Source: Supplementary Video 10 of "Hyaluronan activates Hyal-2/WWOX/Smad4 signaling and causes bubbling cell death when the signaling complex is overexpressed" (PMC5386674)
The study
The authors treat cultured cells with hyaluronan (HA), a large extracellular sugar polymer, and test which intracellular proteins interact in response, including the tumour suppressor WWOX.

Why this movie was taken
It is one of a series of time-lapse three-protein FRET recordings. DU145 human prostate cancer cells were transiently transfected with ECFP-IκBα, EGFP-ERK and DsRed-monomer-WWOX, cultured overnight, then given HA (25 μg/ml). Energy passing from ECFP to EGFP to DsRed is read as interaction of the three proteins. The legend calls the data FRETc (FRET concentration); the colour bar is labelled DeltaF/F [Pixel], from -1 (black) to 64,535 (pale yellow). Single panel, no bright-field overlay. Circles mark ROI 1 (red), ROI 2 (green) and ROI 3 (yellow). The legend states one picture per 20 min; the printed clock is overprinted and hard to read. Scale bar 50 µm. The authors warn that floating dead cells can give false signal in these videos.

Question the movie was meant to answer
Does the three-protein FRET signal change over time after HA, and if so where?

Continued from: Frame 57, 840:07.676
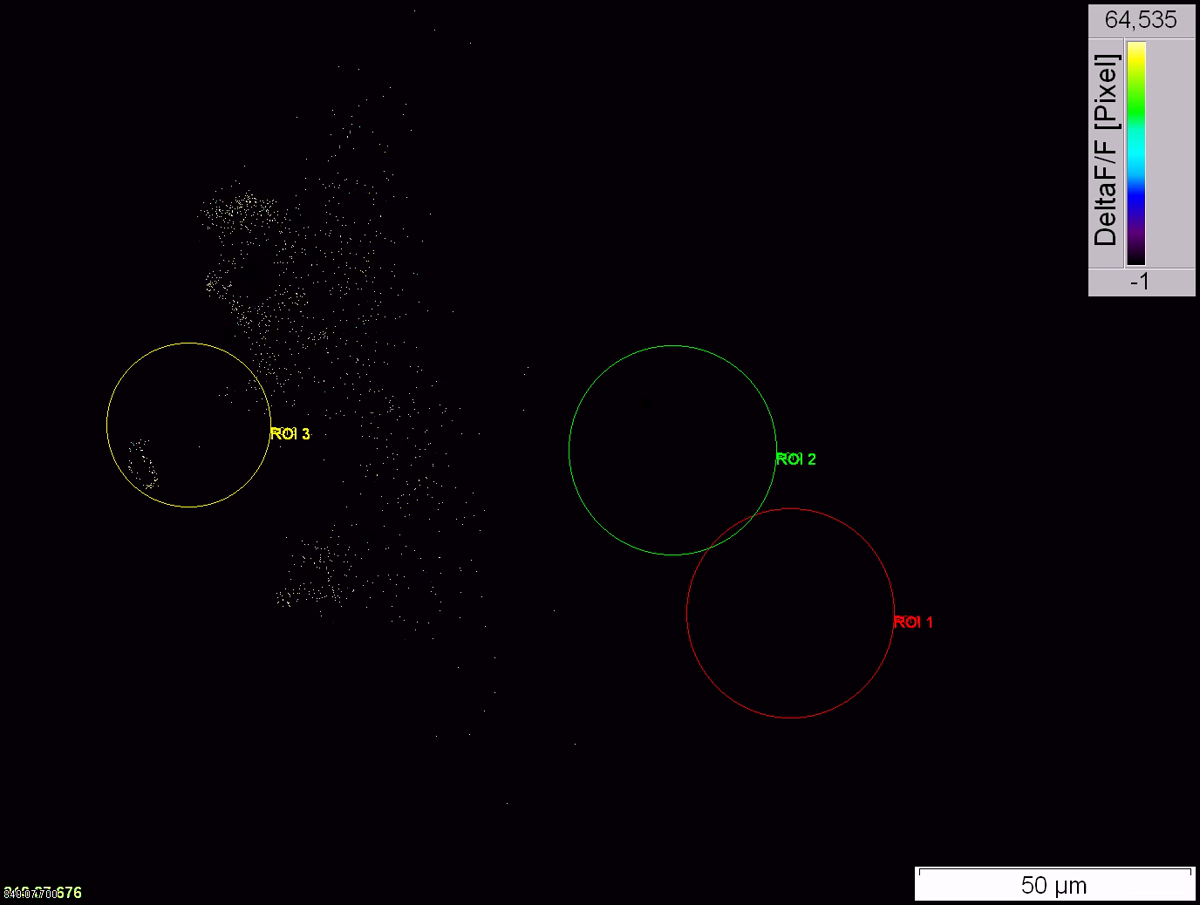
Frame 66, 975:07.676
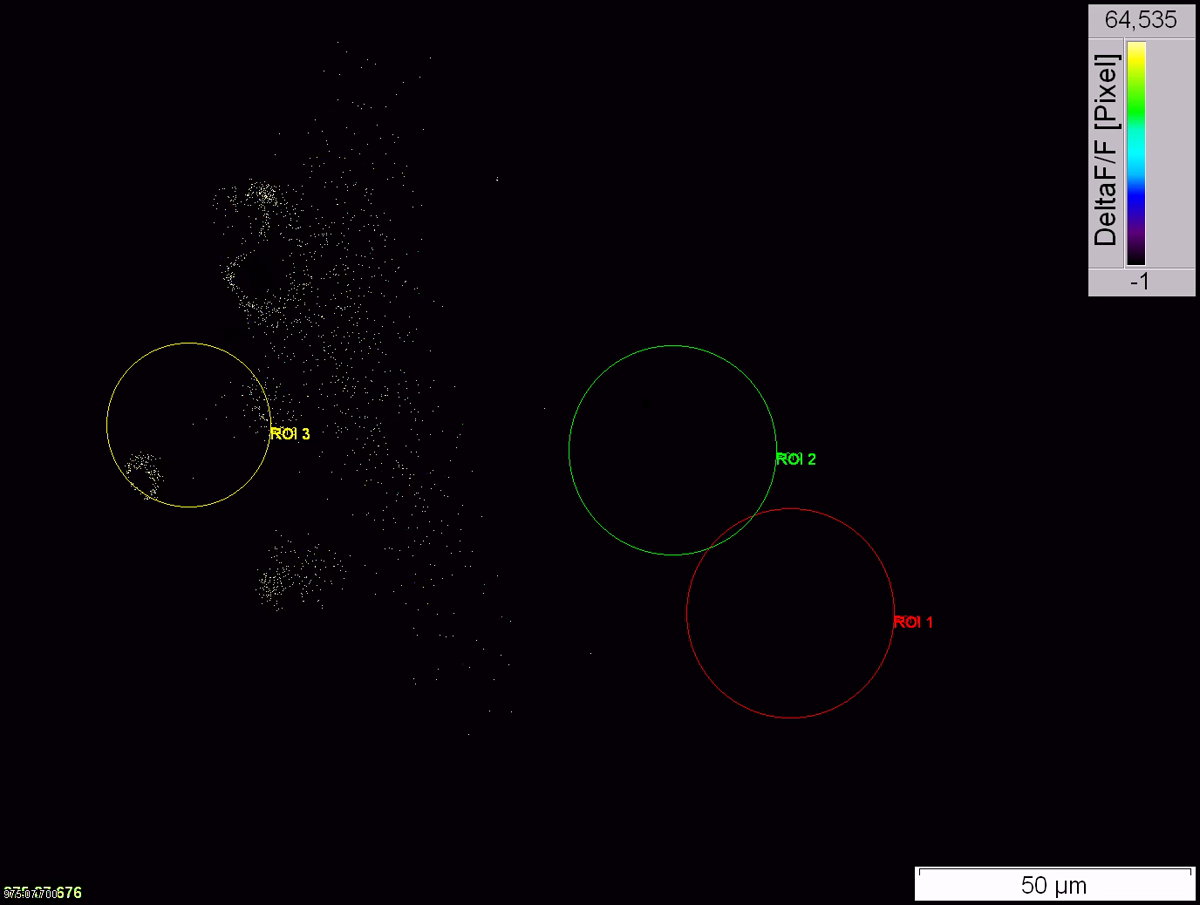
The cells beside ROI 3 now gather their IκBα–ERK–WWOX signal inward instead of spreading. The rim closed by about 945 min into a nearly complete loop around the roughly 10 µm dark centre, the cap drew together above it, and the body shifted about 4 µm toward the long territory. A narrow line still joins cap to loop. One cell may be contracting around a nucleus or large vacuole, but the loop's own upper edge is easier to explain as the border between two touching cells. Its lower part separated by about 915 min, leaving a patch at ROI 3's edge, perhaps a retracting end or another cell.

The lower cluster packed its signal into a dense focus at its outer corner at 855 min and lost it within 15 min. It moved about 5 µm away from ROI 3, then returned about 10 µm after 915 min and became denser. Such brief concentration and reversals suit a shuttling cell or loosely held debris.

The loop in ROI 3 rounded and strengthened modestly, possibly a rounding or dying cell. The long territory shows no lasting gain, and ROIs 1 and 2 stay empty.

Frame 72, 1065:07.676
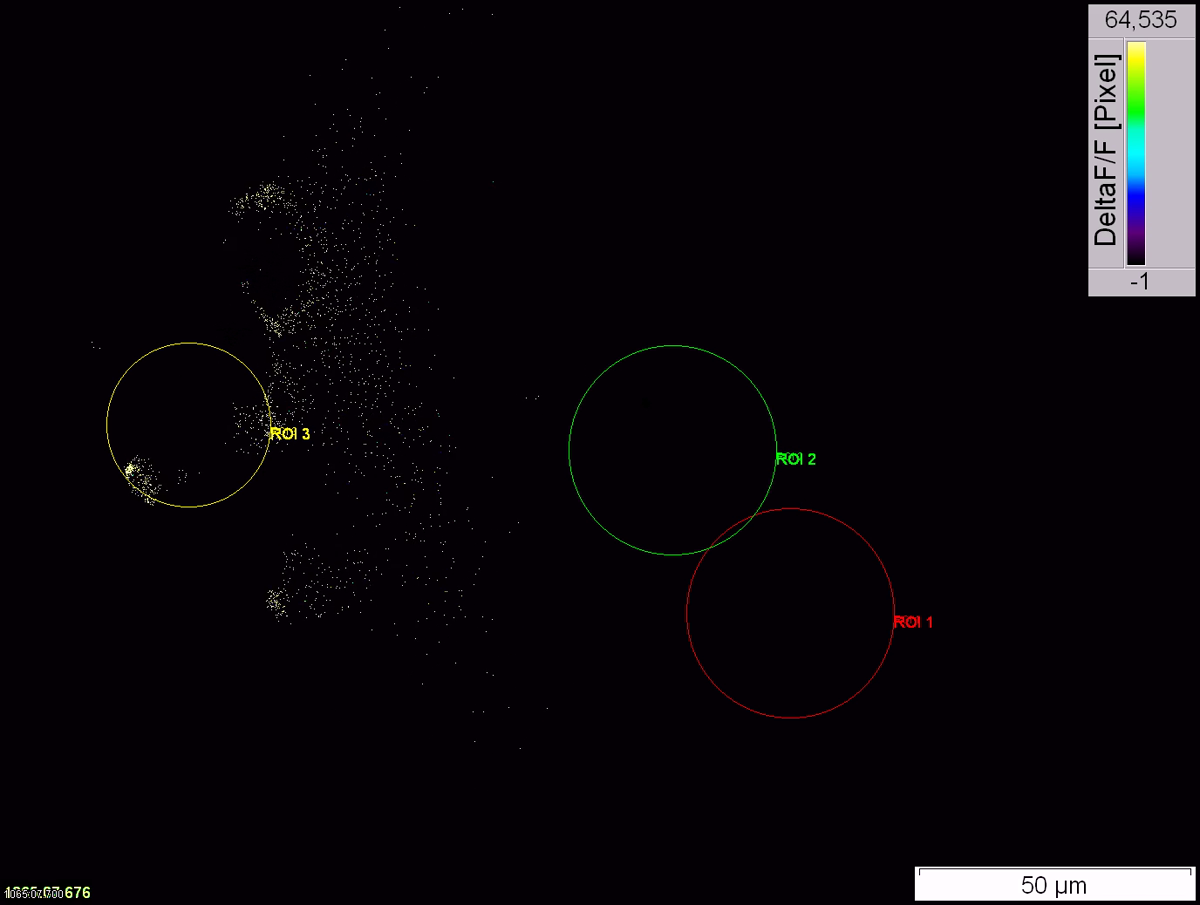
The body beside ROI 3 opens up while its IκBα-ERK-WWOX signal moves to the margins. The outer rim reappeared by 1020 min, then thinned step by step until the dark centre, now roughly 11 by 19 µm, lay open on its outer side beneath the cap. The line that separated cap from loop is gone, so the hole and the space under the cap have merged. One cell spreading around a nucleus is possible, but two neighbours edging apart around a bare gap would look the same.

The patch at ROI 3's edge has persisted and widened, with a faint trail to the lower arc. This weakens my retracting-end reading; a protrusion or separate cell fits better.

The loop in ROI 3 filled in and, mainly after 1035 min, gained an intense focus about 2 µm wide at its outer edge. A shrinking or dying cell packing its proteins together could do this, as could local complex formation. The lower cluster thinned into a fan with a small dense outer tip. The long territory shows no clear sustained gain, and ROIs 1 and 2 remain empty.

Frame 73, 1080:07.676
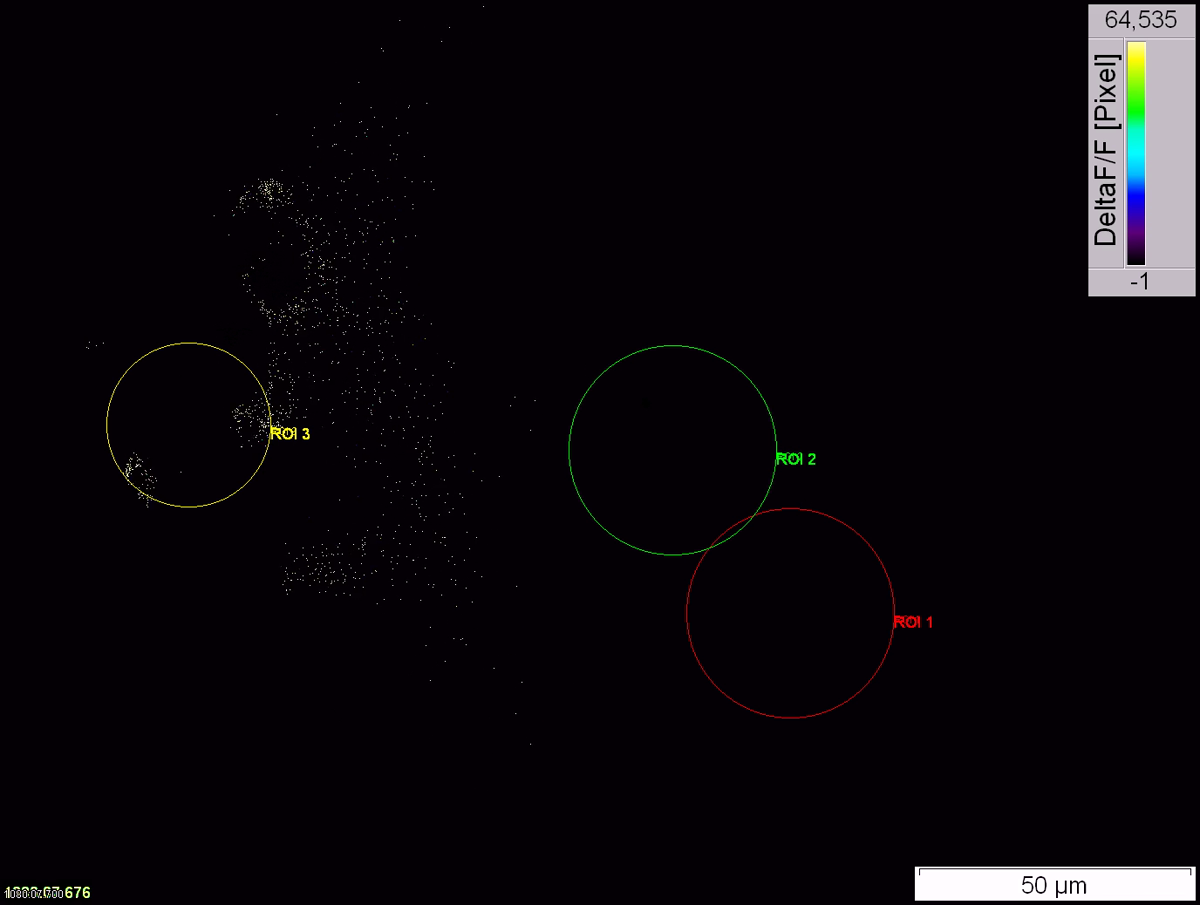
The cells redistribute their weak IκBα–ERK–WWOX signal again, with no shared gain. The loop in ROI 3 lost its intense focus within this one 15 min step and reopened around a small dark centre, though it held its place. That weakens my suggestion of a dying cell steadily packing its proteins together; brief local clustering, a change in focus or plain flicker fits better. The long territory also thinned, so part of the loss may be a general dip in detection.

The patch at ROI 3's edge became slightly denser despite that dip, which supports a persistent protrusion or separate cell. Beside it, the ring's outer rim partly re-formed around a dark centre about 11 µm wide, while the cap stayed put. This reversal speaks against a steady opening, but does not settle whether one cell or two neighbours surround the gap.

The lower cluster lost its dense tip and drew about 5 µm upward into a loose band, another reversal typical of a shuttling cell or loosely held debris. ROIs 1 and 2 remain empty.

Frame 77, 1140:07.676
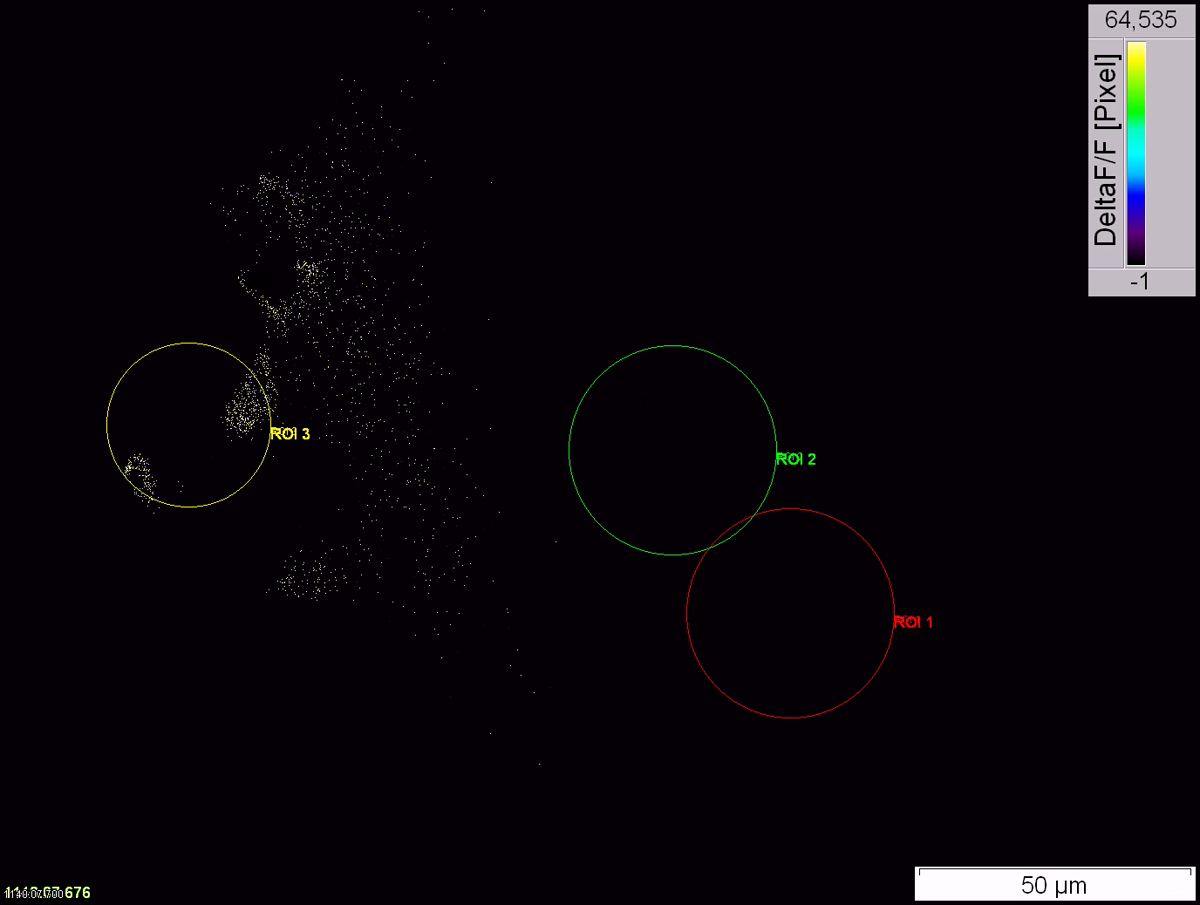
The cell or protrusion at ROI 3's edge now carries more IκBα–ERK–WWOX signal. Its patch changed little until about 1095 min, then nearly tripled its signal in three even steps, growing into a teardrop about 16 µm long that tapers toward the neighbouring ring. The long territory shows no matching gain, so a general rise in detection is unlikely. More complexes could explain this, but the patch also lost its spread toward the long territory, so a body gathering itself and thickening, or rising expression, fits as well.

The loop in ROI 3 regained its intense focus at the same outer edge by 1110 min, then lost it again by 1140 min. This recurrence favours a fixed structure passing in and out of detection over random flicker.

Around the ring's dark centre, the rim drew to an outward point, then reopened above it as a small cluster strengthened on the inner side; one cell or two remains unresolved. The lower cluster now stands apart from the long territory, and ROIs 1 and 2 remain empty.

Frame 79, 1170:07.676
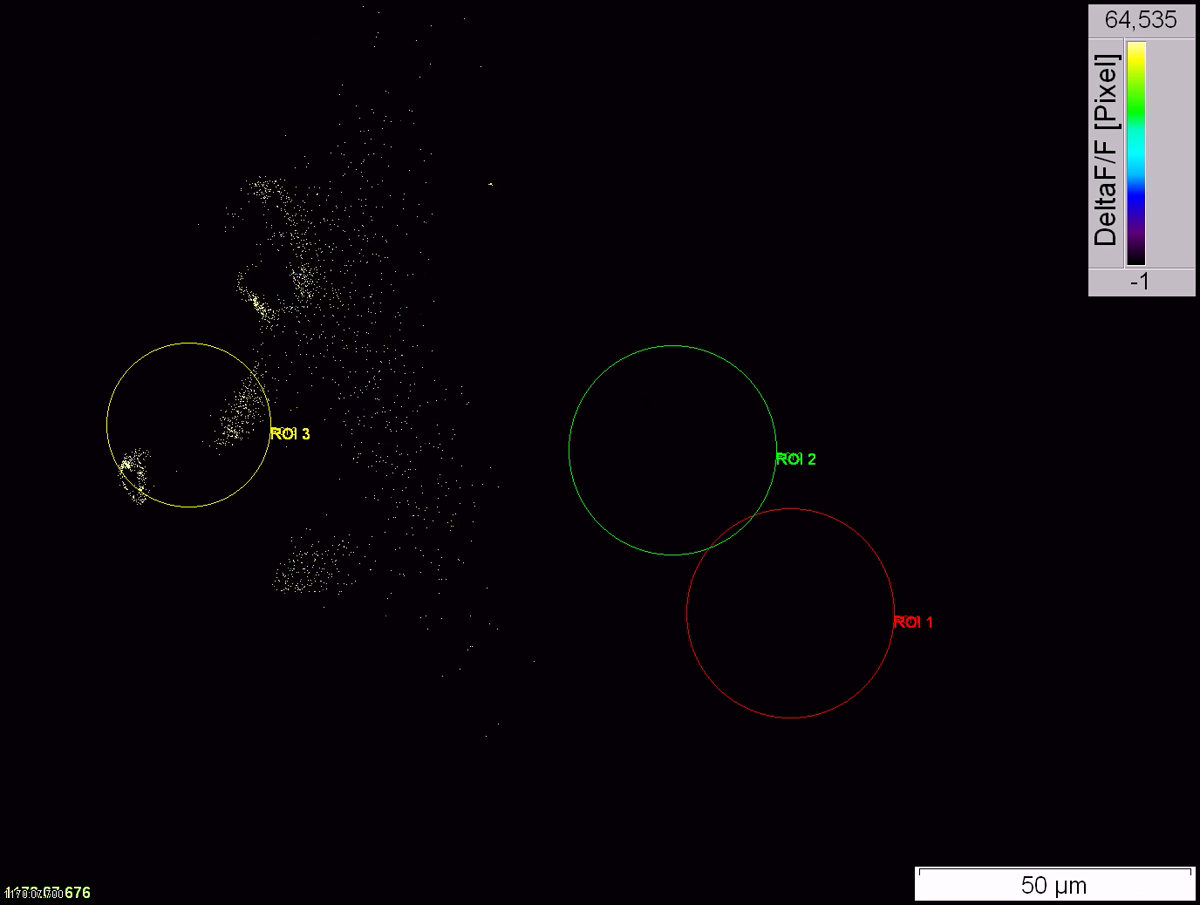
The cells keep redistributing their weak IκBα–ERK–WWOX signal, concentrating it at two outer margins while a neighbour holds its recent gain. Beside ROI 3, the ring's lower outer rim condensed into a dense arc about 9 µm long, and signal now runs almost continuously from the cap down the inner side of the dark centre. This is compatible with one cell packing thicker cytoplasm along its edge, though two touching cells remain possible; local complex formation would look the same.

The loop in ROI 3 closed around a narrow dark centre and regained its intense focus at the same outer edge. This third appearance supports a fixed structure that varies in thickness, focal height or protein association.

The patch at ROI 3's edge kept about the same amount of signal but stretched it further into the ROI, and lost most of its link to the ring. A cell or protrusion changing shape after its gain fits this; rising expression or association could still explain why the gain has held. The lower cluster broadened again, the long territory shows no clear gain, and ROIs 1 and 2 remain empty.

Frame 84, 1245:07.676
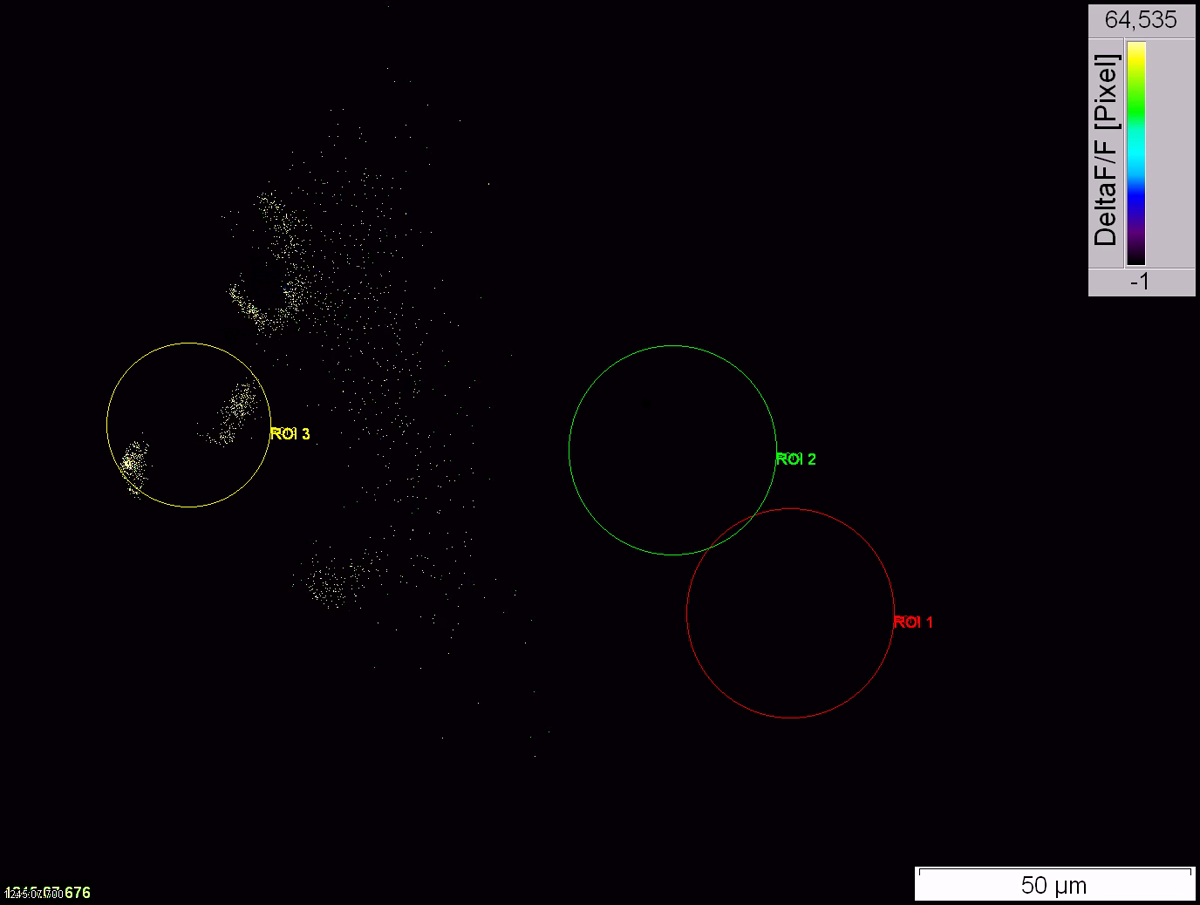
The cells still rearrange their IκBα–ERK–WWOX signal without a shared gain. Beside ROI 3, the dense outer arc weakened until about 1230 min, then recovered by 1245 min as a longer band, joining the inner side into a hook about 23 µm long around a dark centre that stays open outward. The cap narrowed and drew in toward this inner side. A single cell with cytoplasm bent around a nucleus fits this continuity, but two touching cells remain possible. The return of density to the same margin suggests a lasting thick edge or a site where association recurs.

The loop in ROI 3 filled in, mainly after 1200 min, into a compact body about 10 µm long, with dense signal at the same outer edge. A rounding cell would look like this, as would local complex formation or a focus change; earlier reopenings caution against calling it lasting.

The patch at ROI 3's edge lost its remaining link to the ring and formed an inward foot, which favours a separate cell over a protrusion. The lower cluster jumped about 6 µm away and back within 30 min, a pace that favours loosely held debris over steady migration. ROIs 1 and 2 remain empty.

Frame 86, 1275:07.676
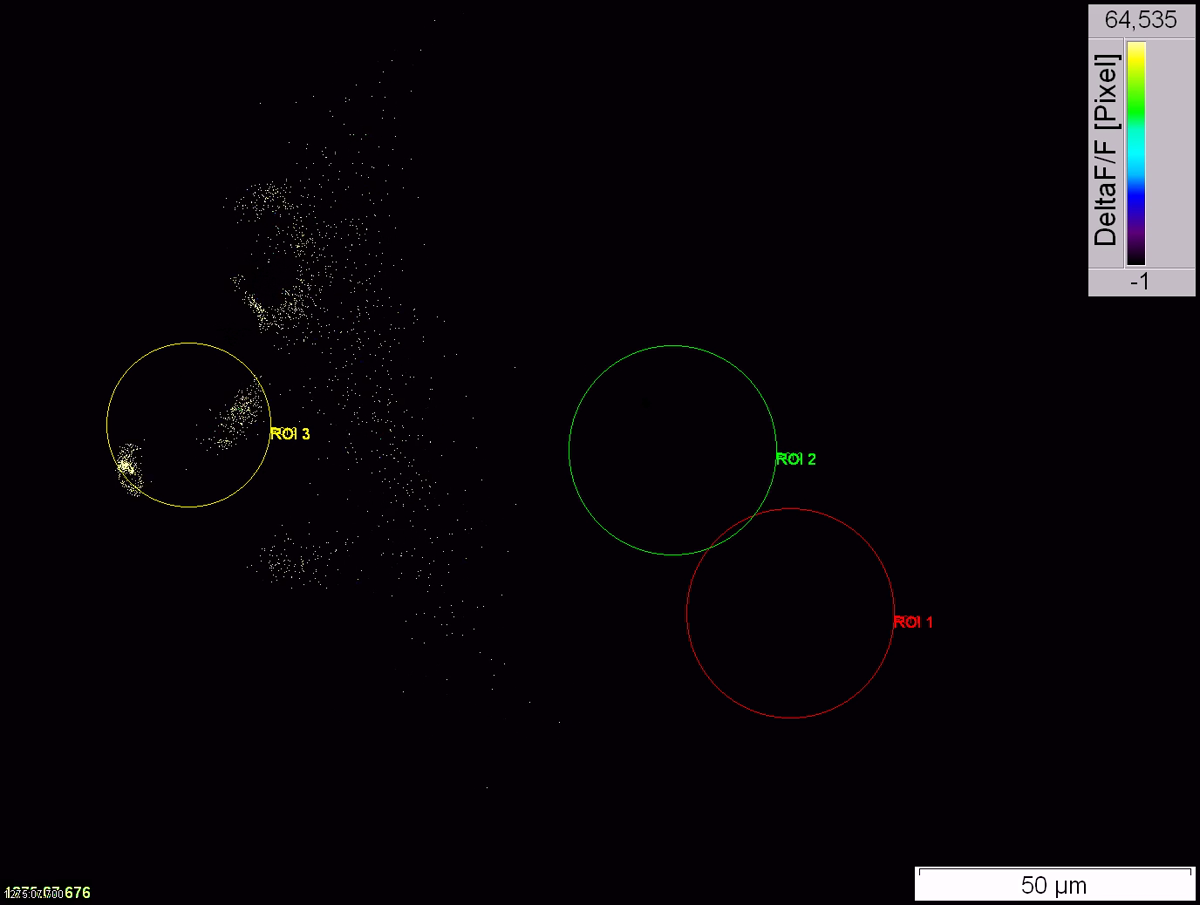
The cells keep moving and reshaping their weak IκBα–ERK–WWOX signal, with no shared gain. Beside ROI 3, the cap spread outward again by 1260 min, then partly separated from the inner side. The hook's outer arm thinned to a narrow line while its inner side became more diffuse. This break weakens the one-cell reading I drew from the hook's continuity; a cell with uneven cytoplasm around a nucleus and two touching cells again fit about equally well.

The body in ROI 3 stays compact, and its outer-edge focus became denser by 1275 min. That supports a contracted or rounding attached cell, although local complex formation would look the same and this focus has come and gone before.

The lower cluster moved about 8 µm toward ROI 3 over two similar steps while becoming sparser. The ring stayed put, so stage drift is unlikely; a cell moving and flattening is possible, but its earlier reversals still suit loosely held debris. The patch at ROI 3's edge changed little, and ROIs 1 and 2 remain empty.

